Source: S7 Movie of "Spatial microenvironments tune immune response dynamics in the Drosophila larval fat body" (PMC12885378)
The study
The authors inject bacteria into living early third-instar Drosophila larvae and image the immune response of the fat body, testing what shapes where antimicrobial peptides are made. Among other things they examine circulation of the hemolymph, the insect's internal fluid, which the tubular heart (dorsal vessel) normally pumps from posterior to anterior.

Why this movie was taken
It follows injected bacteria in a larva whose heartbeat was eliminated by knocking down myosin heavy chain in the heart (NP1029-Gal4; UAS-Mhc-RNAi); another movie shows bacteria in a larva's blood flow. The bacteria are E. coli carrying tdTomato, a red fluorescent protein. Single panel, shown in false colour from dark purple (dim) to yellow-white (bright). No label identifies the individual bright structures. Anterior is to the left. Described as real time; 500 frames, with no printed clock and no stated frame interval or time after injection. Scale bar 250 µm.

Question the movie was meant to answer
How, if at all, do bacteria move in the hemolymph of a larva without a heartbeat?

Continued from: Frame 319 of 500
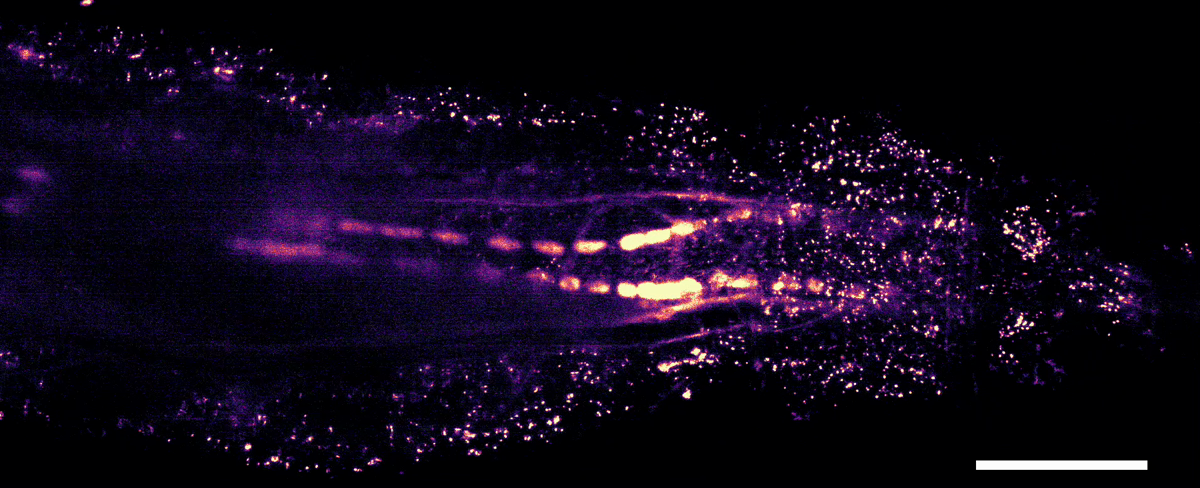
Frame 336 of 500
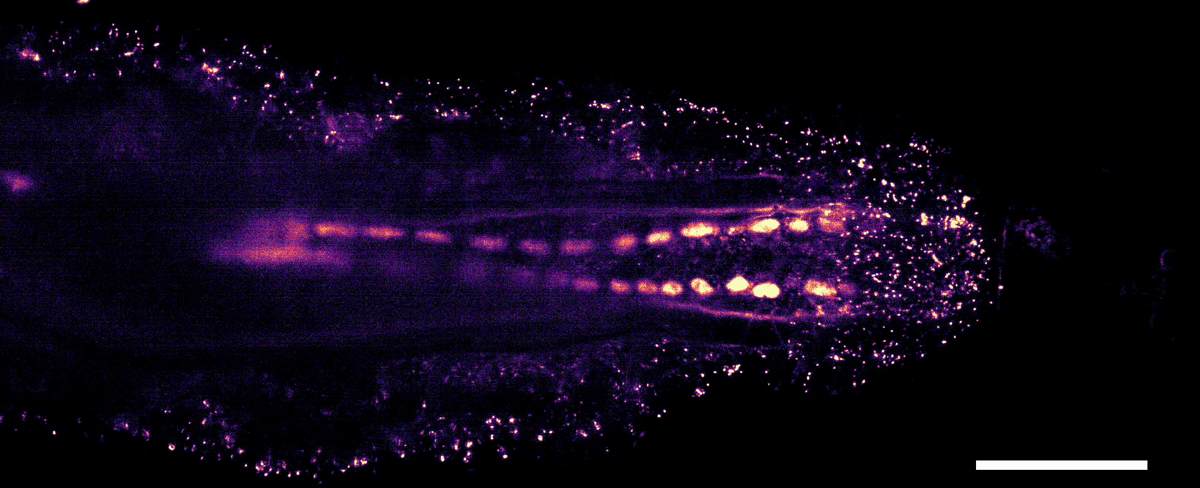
The rear heart region now re-lengthens as the contraction moves into the last tail segments, completing the head-to-tail wave. Nephrocytes that had merged at mid-heart separate into individual cells: those in front slip forward by about 15–20 µm and the hindmost slide farther, by roughly 35–50 µm, backward, mostly in the first two thirds of the interval. The kinked lengthwise strands straighten with them. The cells' earlier brightening therefore came from crowding and focus, not uptake.

Behind the segment fold, bacterial clusters stay recognizable until late, then fade in place as the tail beyond becomes almost invisible. The tail has probably been drawn in or curled out of focus, leaving bacteria crowded against a rounded rear edge. Over the heart the bacterial layer thins as the nephrocytes sharpen, again more like tissue passing through focus than flow.

The gap between the rows barely changes during this stretch, so nothing resembles a beat. Specks between the rows persist without a forward stream; local sloshing remains possible.

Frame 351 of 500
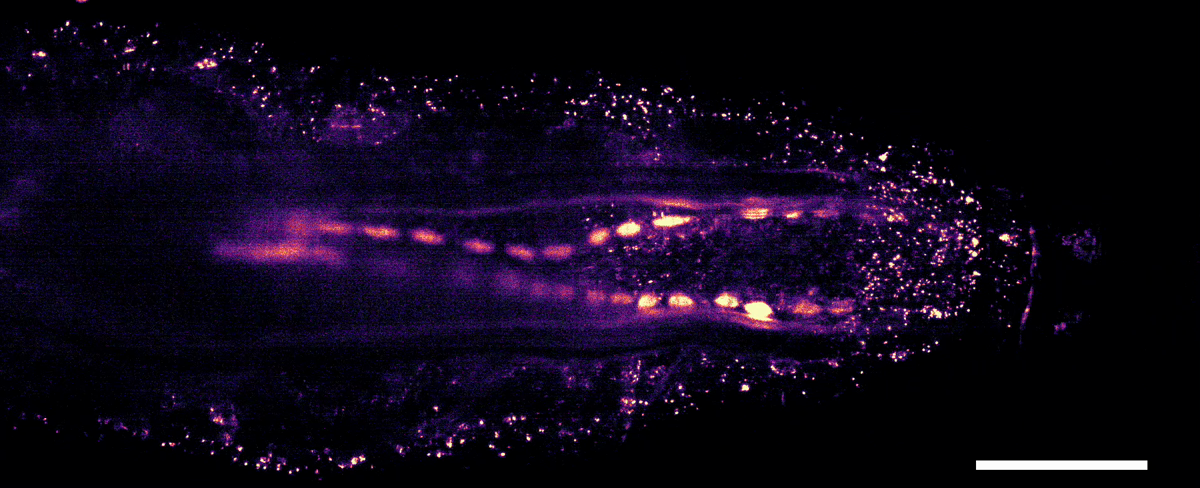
The tail starts to relax behind the finished wave, and the rear heart region widens without visibly pumping. After a near-pause, both posterior nephrocyte rows move outward with increasing speed, widening the gap by about half, while the narrow anterior part hardly changes. Nephrocytes farther forward also slide ahead more than the hindmost ones, so the tissue is still re-lengthening. The tail fades, then reappears behind the heart, probably re-extending or returning to focus.

This widening is more symmetrical than the earlier lopsided ones, so twisting alone no longer explains it. Displaced hemolymph may be inflating a slack heart, or gut and fat body pressing from below may spread the rows; alary muscles could also pull outward. A beat would require narrowing driven by the heart wall, not seen here.

Specks become more distinct toward the front of the widened region, while its rear darkens. Some bacteria may have been displaced forward locally, although a focus change could look similar; no stream continues into the narrower anterior vessel.

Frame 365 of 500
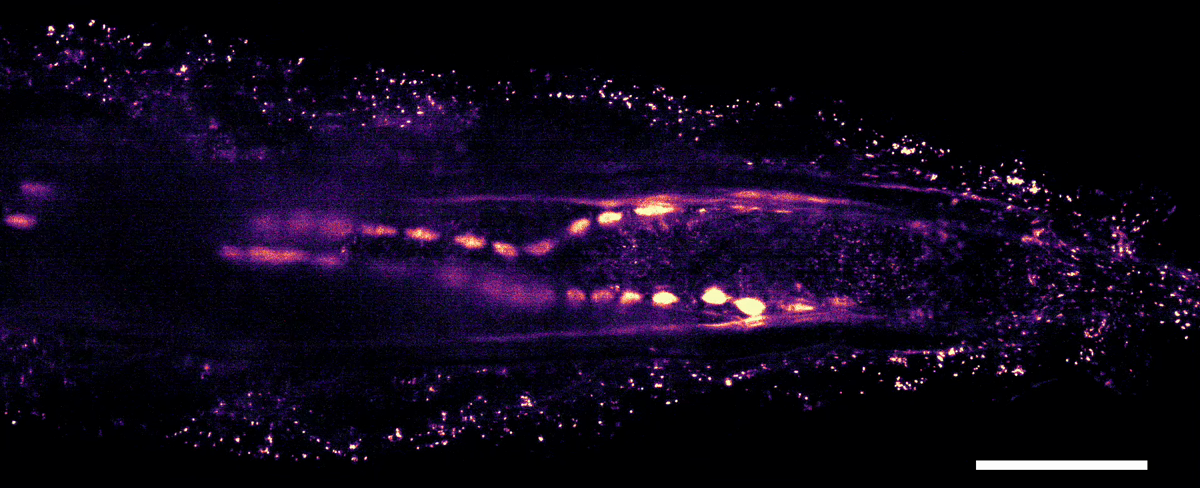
The tail re-extends as the body wall relaxes, stretching the tissue behind the heart without a heartbeat. The fold there flattens and disappears. Two clusters of bacteria beyond it, one on each side, sharpen in place and then move backward, fastest near the end; their return into focus means the tail was withdrawn, not cleared of bacteria. The packed bacterial layer over the rear heart spreads and thins, while lengthwise strands extend straight into the tail.

Mid-heart nephrocytes slide forward more than the hindmost, and the most anterior barely move. The gap stays wide, with no rebound narrowing, so the recent widening looks like a sustained change of posture or filling rather than one phase of a beat.

A crosswise band of puncta appears over the heart and then dims. It lines up with puncta in one flank, so it is probably a body-wall layer passing through focus, perhaps with sessile hemocytes. Specks between the rows form no forward stream. Two bright bodies near the head, possibly anterior nephrocytes, also come into view.

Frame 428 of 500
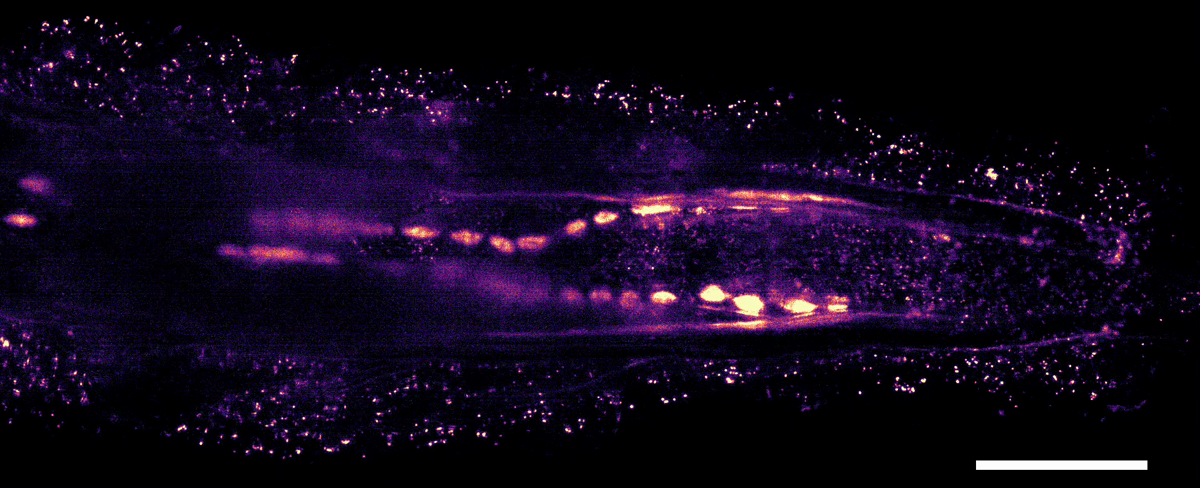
The last movement of the tail dies away early in the interval, and the larva then rests with the heart region held wide. Flank bacteria near the tail slip slightly forward and the outermost tail puncta vanish, so re-extension stopped short and the tip was probably drawn in or tilted out of focus. At the same time two hindmost nephrocytes brighten and the lengthwise strands sharpen back to a rounded tail edge, as expected if this tissue came into focus.

For the remainder, the nephrocytes stay nearly fixed and the gap neither narrows nor widens. Persistence through rest supports a sustained posture or a slack, filled heart over one phase of a beat. Bacteria appear in one anterior flank and remain, probably a layer carried into focus.

Fine specks fill the space between the posterior rows and behind them, and individual specks keep their places through most of this rest. Those in the rear gap rock together along the body axis by up to about 5 µm, once every six frames or so, while nearby nephrocytes move by less than 1–2 µm. The earlier faint rhythm therefore continues, now clearest in this bacteria-bearing layer, which may be hemolymph or loosely held tissue. The rocking returns the specks to where they started, so it is oscillation without net flow.

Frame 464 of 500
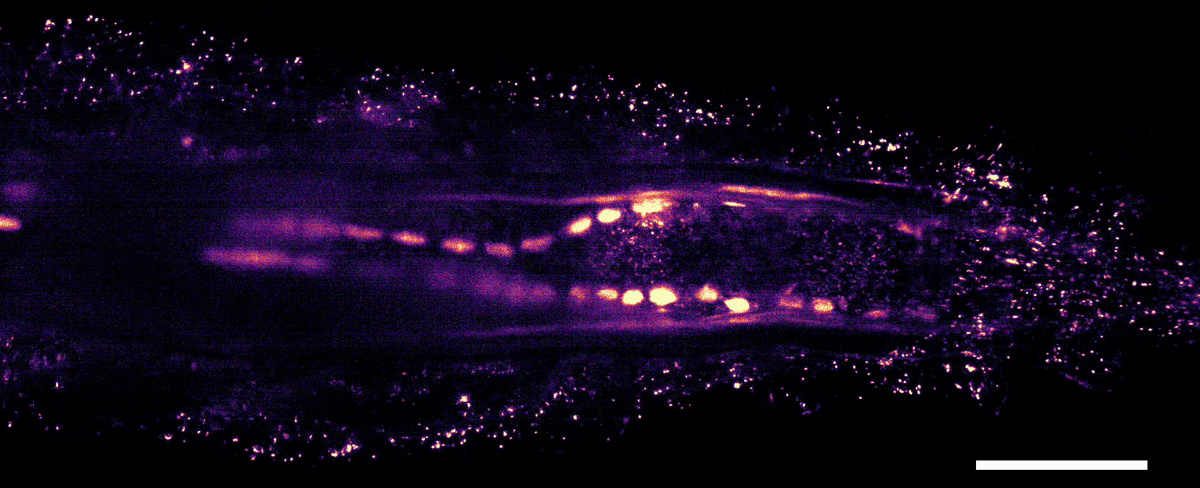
The bacteria in the rear heart region now drift forward before the larva ends its rest with another tail movement. First their small back-and-forth rocking becomes larger and less regular. Then, over roughly the last 20 frames before the tail moves, the band of fine specks between the hindmost parts of the rows slides forward in hesitant steps, by roughly 50 µm. The neighbouring nephrocytes move by less than 10 µm over the same time, and specks just ahead and just behind this band move far less. This is the clearest bacterial displacement relative to the heart cells. The specks keep much of their spacing, so they may ride on a sheet of tissue, such as gut sliding inside the body, rather than float freely in displaced hemolymph.

Elsewhere, a crosswise band of puncta over mid-heart slowly sharpens and the most anterior cells creep forward; the band is probably a bacteria-bearing layer settling into focus.

In the last few frames the rounded tail edge gives way to a broad field of bright bacteria, as expected if the tail tip swung back into focus. Hindmost nephrocytes shift forward and those at mid-heart slightly backward, so tissue between them shortens. Head and tail ends moving forward together fit the piston phase of forward crawling (PMC9199175), so the speck drift was probably early internal displacement in that movement. It stays within the rear region, and no stream continues into the anterior vessel.

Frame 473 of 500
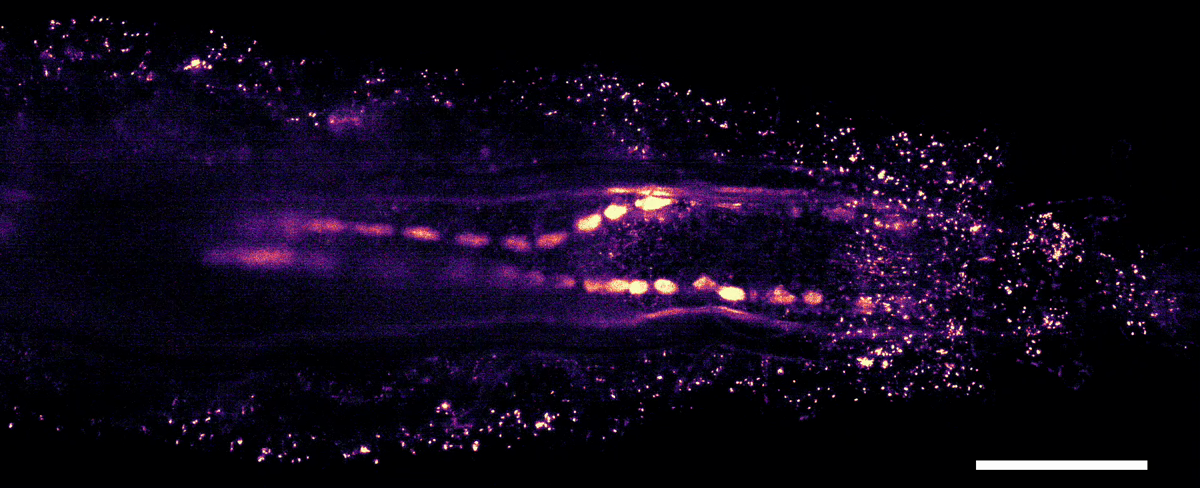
The body wall contracts from the tail again, confirming the tail-led squeeze suspected in the last note, and the heart is compressed along with it. In the first half of the interval the tail draws in quickly and a segment fold forms behind the heart. Bacterial clusters on either side of the fold stay compact and recognizable, as expected if tissue carries them. Movement then almost stops. The hindmost nephrocytes have shifted forward and the mid-heart ones backward, while the most anterior stay nearly put, so the heart region shortens locally.

Sharp bacteria now cover the rear heart, largely an attached layer brought forward and into focus. Among them, fine specks between the rows look briefly smeared lengthwise at the end while neighbouring puncta stay sharp, suggesting some suspended or loosely held bacteria slosh there.

The gap narrows slightly, mainly because one row moves inward. This accompanies the contraction, so passive squeezing remains likelier than a beat, and the dark mid-heart space shows no stream crossing it.

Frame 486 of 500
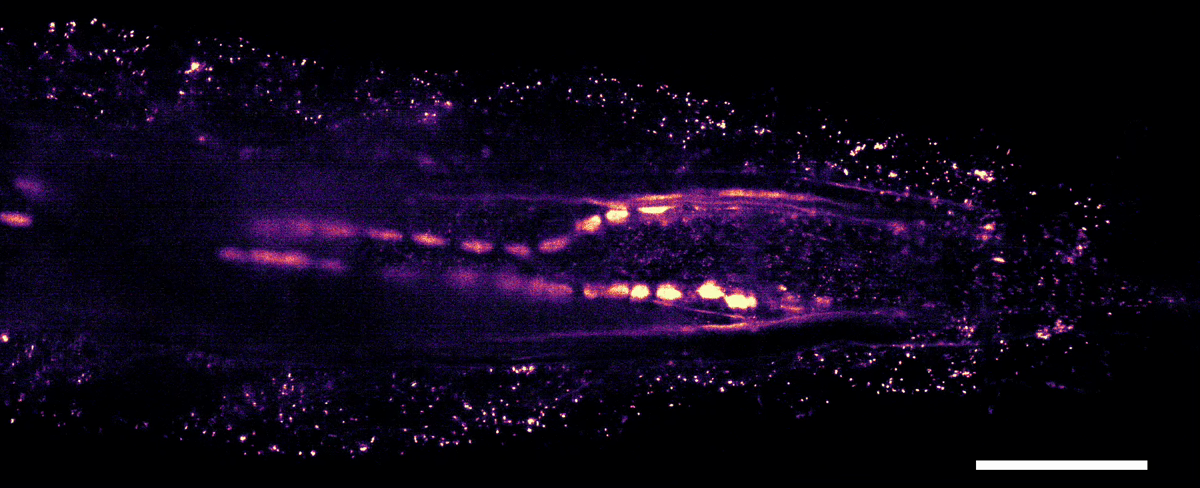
The squeezed tail and rear heart relax, and bacteria redistribute only as the body wall moves. The organs creep slightly backward at first. Then, around mid-interval, the body wall shifts abruptly: the kinked lengthwise strands straighten, the segment fold begins to open, and the tail clusters behind it loosen and fade. The nephrocytes at every level move backward by a fraction of a cell length, with little stretching between them, so the heart is mostly carried along.

The bacterial layer over the rear heart thins while finer specks appear across the formerly dark space between the rows. Two bodies near the head return to view at the same moment, so a shift in focus to a deeper plane probably explains much of this. Release of pressure could also let suspended bacteria slosh into that space, but no sustained forward stream follows.

The gap between the rows is essentially unchanged through the relaxation, again arguing against a heartbeat.

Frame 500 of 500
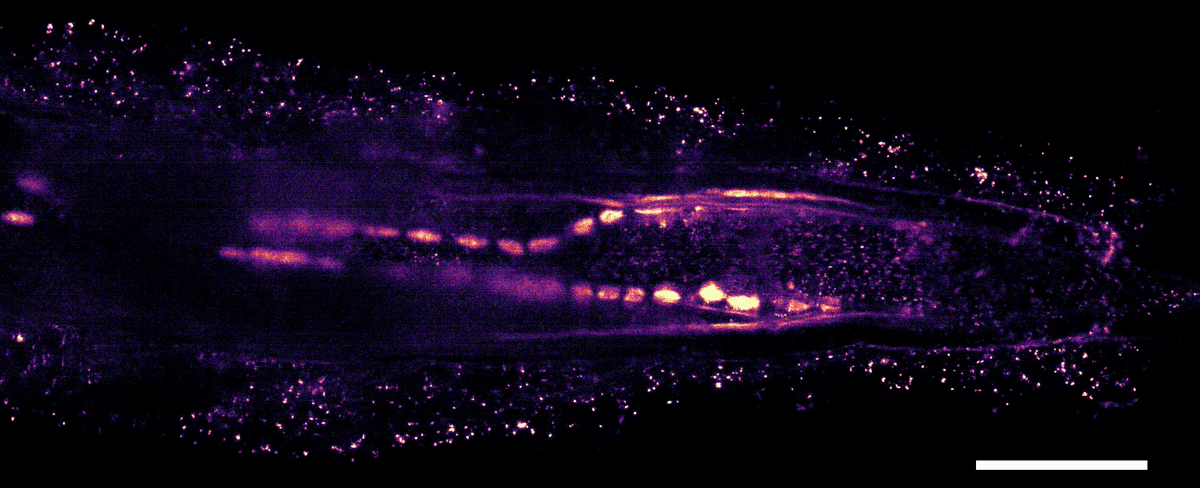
The body wall finishes relaxing: the tail re-extends, then the larva nearly stops, and no directed pumping appears. In the first half of the interval the fold behind the heart opens and the lengthwise strands lengthen into smooth lines reaching the tail. Mid-heart nephrocytes slip slightly forward and the hindmost slightly backward, so the compressed tissue stretches again. The outer strands, with a side branch now visible, are probably tracheal trunks running toward the posterior spiracles.

Bright bacterial clusters over the tail thin out as finer specks and deeper structures appear, probably because the plane now lies below the body-wall layer. Specks between the rows smear lengthwise in some frames and sharpen again within a few frames, and the nephrocytes rock faintly every five or six frames, so the small rhythm persists. The gap is almost constant and the specks form no sustained forward stream.

Across the whole movie, bacteria travel visibly only around body-wall movements: most are carried with tissue, some probably slosh, and one band in the rear heart region slid forward just before the last tail-led squeeze. At rest they rock in place with a faint rhythm of the heart region. This fits a heart too weak to circulate hemolymph, leaving it intermittently stirred, although movement outside this plane could be missed.

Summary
The larval heart normally draws in hemolymph posteriorly and pumps it forward; here, heart muscle lacks myosin heavy chain. Without a clock, times are frame numbers. The body wall supplied nearly all large motion. A tail-led contraction compressed the posterior heart (34–53), then relaxed (53–68). The larva was mostly quiet from about 68 to 265, apart from small twitches, and most bacteria kept their places. A head-to-tail wave then passed backward (about 266–336), bunching bacteria segment by segment, and the tail re-extended by about 370. After another rest, a second tail-led squeeze (about 460–473) relaxed by 500. Two rows of probable pericardial nephrocytes tracked these deformations. The gap between them was wide at 1, narrower by 131 and wide again from 351 to 500. During the rests a faint rhythm, about 2 µm per cycle and one cycle every six frames or so, rocked the heart region and the tissue behind it but not the anterior flanks. Most bright bacteria moved with tissue, probably attached or in sessile hemocytes; finer specks between the rows mostly rocked in place.

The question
Bacteria without a normal heartbeat move mainly when the body moves. Most are carried with tissue (34–40, 306–319), while a few probably slosh briefly, seen as smeared puncta beside sharp ones (53–68, 473). At rest (131–257, 371–428), individual specks between the rows keep their places and only oscillate, with no net flow. The main exception is a band of specks in the rear heart region that slid forward roughly 50 µm just before the last squeeze (about 440–460), while nearby nephrocytes barely moved; it stayed local and may have been sliding tissue. In the companion movie of a pumped larva, specks in the heart lose their arrangement within tens of frames, and its clock shows 0.03 s per frame. The movie therefore shows no obvious sustained directed circulation in this plane, but not a perfectly still heart region, and it cannot exclude deeper flow. It shows nothing about antimicrobial peptides.

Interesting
1. The heart region trembles with a steady period of nearly six frames (72–264, weaker at 384–436). If this movie shares the companion's 0.03 s interval, that is near 6 per second, close to the roughly 5 per second rhythm in the pumped larva's heart and to 4.4 per second reported for one larva in other work (PMC7324573). Weak residual beating would explain it; another pulsing organ could too. In the autofluorescence companion, the wild-type heart region moves several times farther, and the myosin-knockdown larva shows no comparable peak. I am confident of the rhythm, not its source. A heart-wall marker and a stated frame rate would settle it.

2. The space between the nephrocyte rows switches between sustained widths, roughly 120 µm (1, 365, 500) and 85 µm (131), returning to a similar lopsided shape. Posture, gut pressure or filling of a slack heart could set it. I am confident of the change, not the cause. Labelling the heart wall and alary muscles would separate these.

3. Many flank bacteria and specks near the heart hold their positions through rest. Sessile hemocytes may capture them where flow is weak, though adhesion to muscle or heart, or simply stagnant hemolymph, is possible. I am fairly sure of retention, unsure of the holder. A hemocyte marker, hemocyte ablation and inert beads would distinguish these.

